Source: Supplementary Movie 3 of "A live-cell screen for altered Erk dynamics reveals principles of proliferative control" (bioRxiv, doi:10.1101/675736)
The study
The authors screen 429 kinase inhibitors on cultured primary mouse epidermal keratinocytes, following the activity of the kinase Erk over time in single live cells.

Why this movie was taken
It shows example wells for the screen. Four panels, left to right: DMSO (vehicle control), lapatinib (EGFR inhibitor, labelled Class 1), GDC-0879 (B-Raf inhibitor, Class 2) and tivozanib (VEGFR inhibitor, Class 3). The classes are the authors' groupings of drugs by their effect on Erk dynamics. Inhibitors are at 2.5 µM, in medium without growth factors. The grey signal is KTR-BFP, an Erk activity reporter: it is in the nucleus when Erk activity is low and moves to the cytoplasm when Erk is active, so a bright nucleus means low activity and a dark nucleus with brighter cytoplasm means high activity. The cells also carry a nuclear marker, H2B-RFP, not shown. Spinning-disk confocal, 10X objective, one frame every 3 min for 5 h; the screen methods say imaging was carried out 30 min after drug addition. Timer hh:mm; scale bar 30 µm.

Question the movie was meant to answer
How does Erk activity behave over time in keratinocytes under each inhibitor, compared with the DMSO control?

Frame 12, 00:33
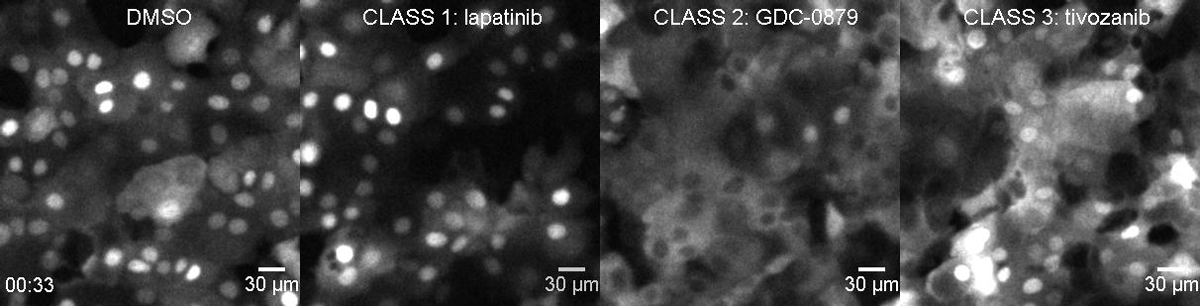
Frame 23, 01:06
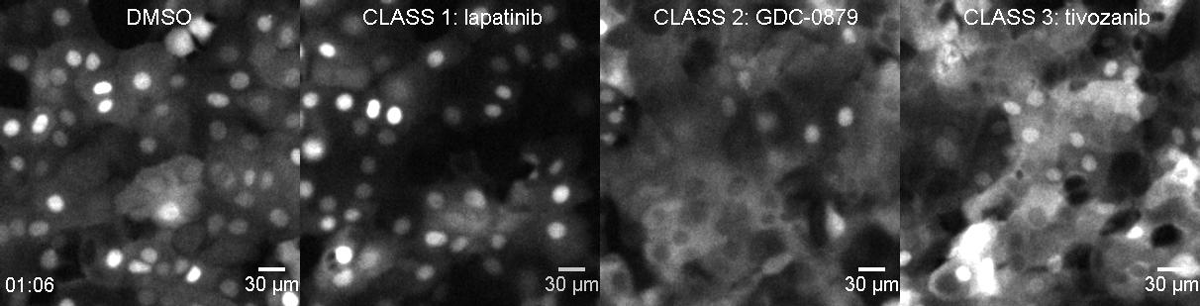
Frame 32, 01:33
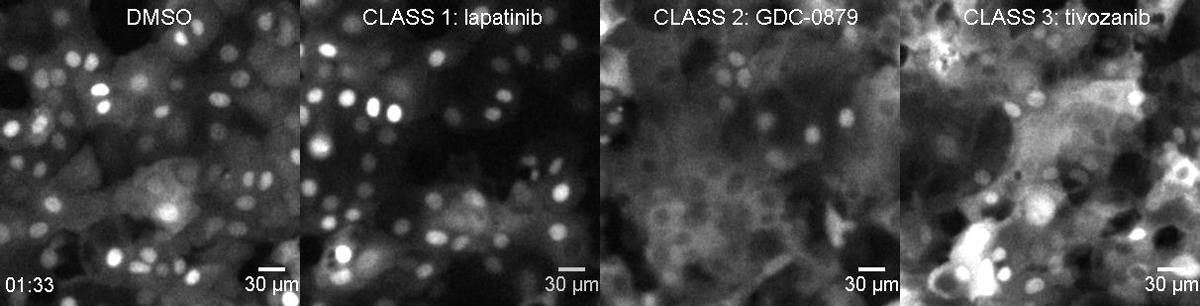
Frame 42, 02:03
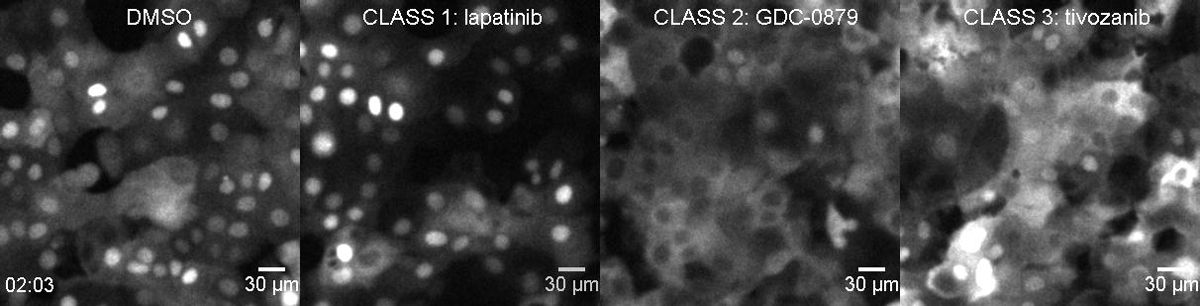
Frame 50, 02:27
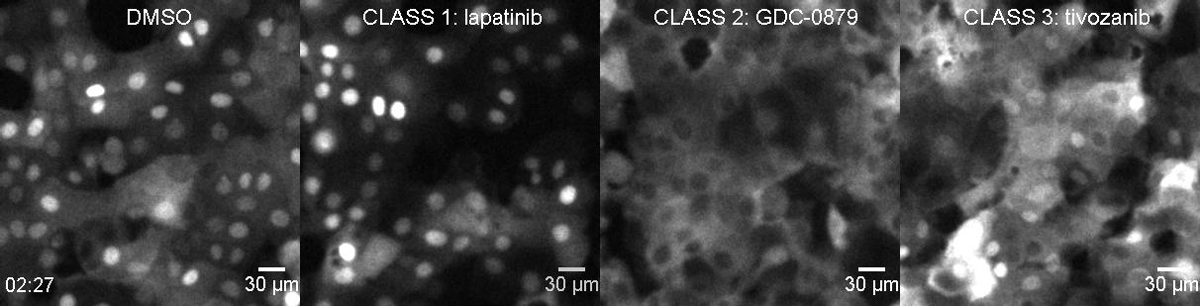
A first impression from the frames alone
GDC-0879 cells dip from uniformly high Erk and then return to sustained high Erk. Seen: nearly all nuclei exclude KTR at 00:00. Some fill from about 00:06, contrast is weakest near 01:15, and dark nuclei return across the sheet by about 02:03-02:27 and stay. The dip is shared but patchy: the upper cluster and centre-right cells fill fully, while many lower nuclei only become less sharply dark. Known: some Raf inhibitors activate wild-type Raf dimers paradoxically, and Erk triggers negative feedback. Inference: an overshoot, feedback trough and recovery, with cells differing in feedback strength. The background describes a class, not this transient. My earlier notes record a similar dip in the authors' separate GDC-0879 recording.

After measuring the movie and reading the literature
A Raf drug's shared first Erk dip
In one filmed well of mouse skin cells given a B-Raf inhibitor that switches Erk on, about half of the tracked high-Erk nuclei dipped together about an hour into filming and then recovered; the authors' figures already plot single cells doing this.

What could not be tested comes first: there are no frames before drug, no replicate screen well and no feedback perturbation, and in Movie 4 the count test did not clearly separate GDC-0879 from the antibody panels.

In the GDC-0879 well most nuclei begin with the reporter excluded, meaning high Erk activity. Many fill within the first hour, exclusion is weakest at about 75-80 min, and it returns by about 2-2.7 h. Of dark-seeded positions, 26 of 46 tracked forward and 18 of 39 tracked backward dip and recover. Moving the same windows 93 min later gives 3 of 46 and 2 of 39, and the other three wells tracked backward give 4 of 71. Seven of 16 hand-viewed tracks pass from dark to level or bright and back; two stay dark throughout. Texture, noise and frame order are steady. The dip is real and patchy. The recovery is sustained only on average, because single nuclei fade or refill later. The patches do not follow height in the field or cell spacing significantly.

In Movie 4 the GDC-0879 panel shows a similar course by eye and in the dark-seed mean. By count it is 6 of 19 forward and 6 of 23 backward, above DMSO (0 of 16, 0 of 17) but forward no higher than the anti-VEGFR2 panel (8 of 17). The repeat is suggestive.

The best explanation is the first of the slow Erk pulses this drug is known to cause, roughly aligned by its addition. Fig 4F is the strongest support: the drug is added after about an hour of imaging, and both plotted cells peak, trough 0.7-1.1 h later and rise to a high level. One SB590885 trace in Fig 3D and two of five GDC-0879 traces in Fig 4A are similar; three of five are not. The text calls these long, low-frequency pulses, and Figs 5B and 7 summarise them so.

Against a purely drug-driven account, plotted DMSO and lapatinib traces in Fig 3D also start high and fall, 5 of 15 forward DMSO seeds here dip, and the trough comes later after drug than in Fig 4F. Handling may contribute to the first high phase.

The first reader's feedback mechanism is plausible from known biology but untested here. The observation is confirmed for this well and largely plotted in the source. What remains is that many cells share the first trough, which is modest and expected when all cells receive a drug at once. A drug-aligned population average with vehicle added at the same moment would settle it.

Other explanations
1. Handling or medium-addition surge that decays, then the slow drug effect (0.2). For: the one DMSO and one lapatinib trace in Fig 3D start high and fall within about an hour; cabozantinib cells in Fig 4F fall before drug; forward DMSO dark seeds dip in 5/15 here. Against: backward DMSO 3/22 and Movie 4 DMSO 0/16 and 0/17; a trough also follows late drug addition in Fig 4F. A mixture is possible.
2. Two-step pharmacology, B-Raf block then dimer activation or falling drug level (0.1). Against: Fig 4F peak comes before the trough. Not tested otherwise.
3. Crowding as cause of the patchiness: the paper reports higher Erk offset at higher density (Fig S3B). Tested weakly here and not supported: neighbour spacing vs fill rho 0.17, p=0.29, n=39; local brightness rho 0.32, p=0.04, uncorrected for three tests.
4. Focus, bleaching, scaling, splice: rejected.

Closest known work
Nearest: the source preprint 10.1101/675736 (opened, parts): same drug, cells and reporter; plots single-cell trough and recovery. Left as new: only that the first trough is shared, in about half the seeds of one well.
PMC3150364 (passages read): GDC-0879 moves C-Raf to the membrane, and blocking MEK adds to GDC-0879-induced dimers and C-Raf activity, taken as feedback release. Same drug; no Erk dip time course in the passages read.
PMC5206726 (passages read): model in which Erk-to-SOS feedback gives Erk oscillations of an hour or more; no Raf inhibitor in the passages found.
PMC9189677 (abstract only): Erk-Raf and RSK2-SOS feedback under optogenetic input.
PMC4974650 (abstract only): vemurafenib activates Erk in human keratinocytes; no single-cell dynamics in the abstract.
Aoki 2013 and Bugaj 2018, cited by the source for slow Erk dynamics: one title search did not return Bugaj; neither read.

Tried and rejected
Blob counts per frame: mix nuclei, rings and gaps; not relied on. Forward-only tracking and any-size dip counts: not specific (DMSO 8/15, lapatinib 10/22). The first version compared only with tivozanib and gave p=0.0002 and 1e-6; those values overstate it, since DMSO and lapatinib dark seeds, partly gaps, dip more often than tivozanib and seeds are not independent. Movie 4 count test: not clearly different from the antibody panels forward. Movie 4 all-seed mean does not show the dip. Spacing, height in field and brightness as predictors of fill: two null, one weak. Fixed-position measure of the upper cluster failed because cells move. Synchrony R (0.25 for the first 3 h, 0.012 for the last 2 h, forward; but 0.173 and 0.227 backward) is distorted by seed selection, so desynchronisation rests on the montage only. Focus, bleaching, splice: negative.

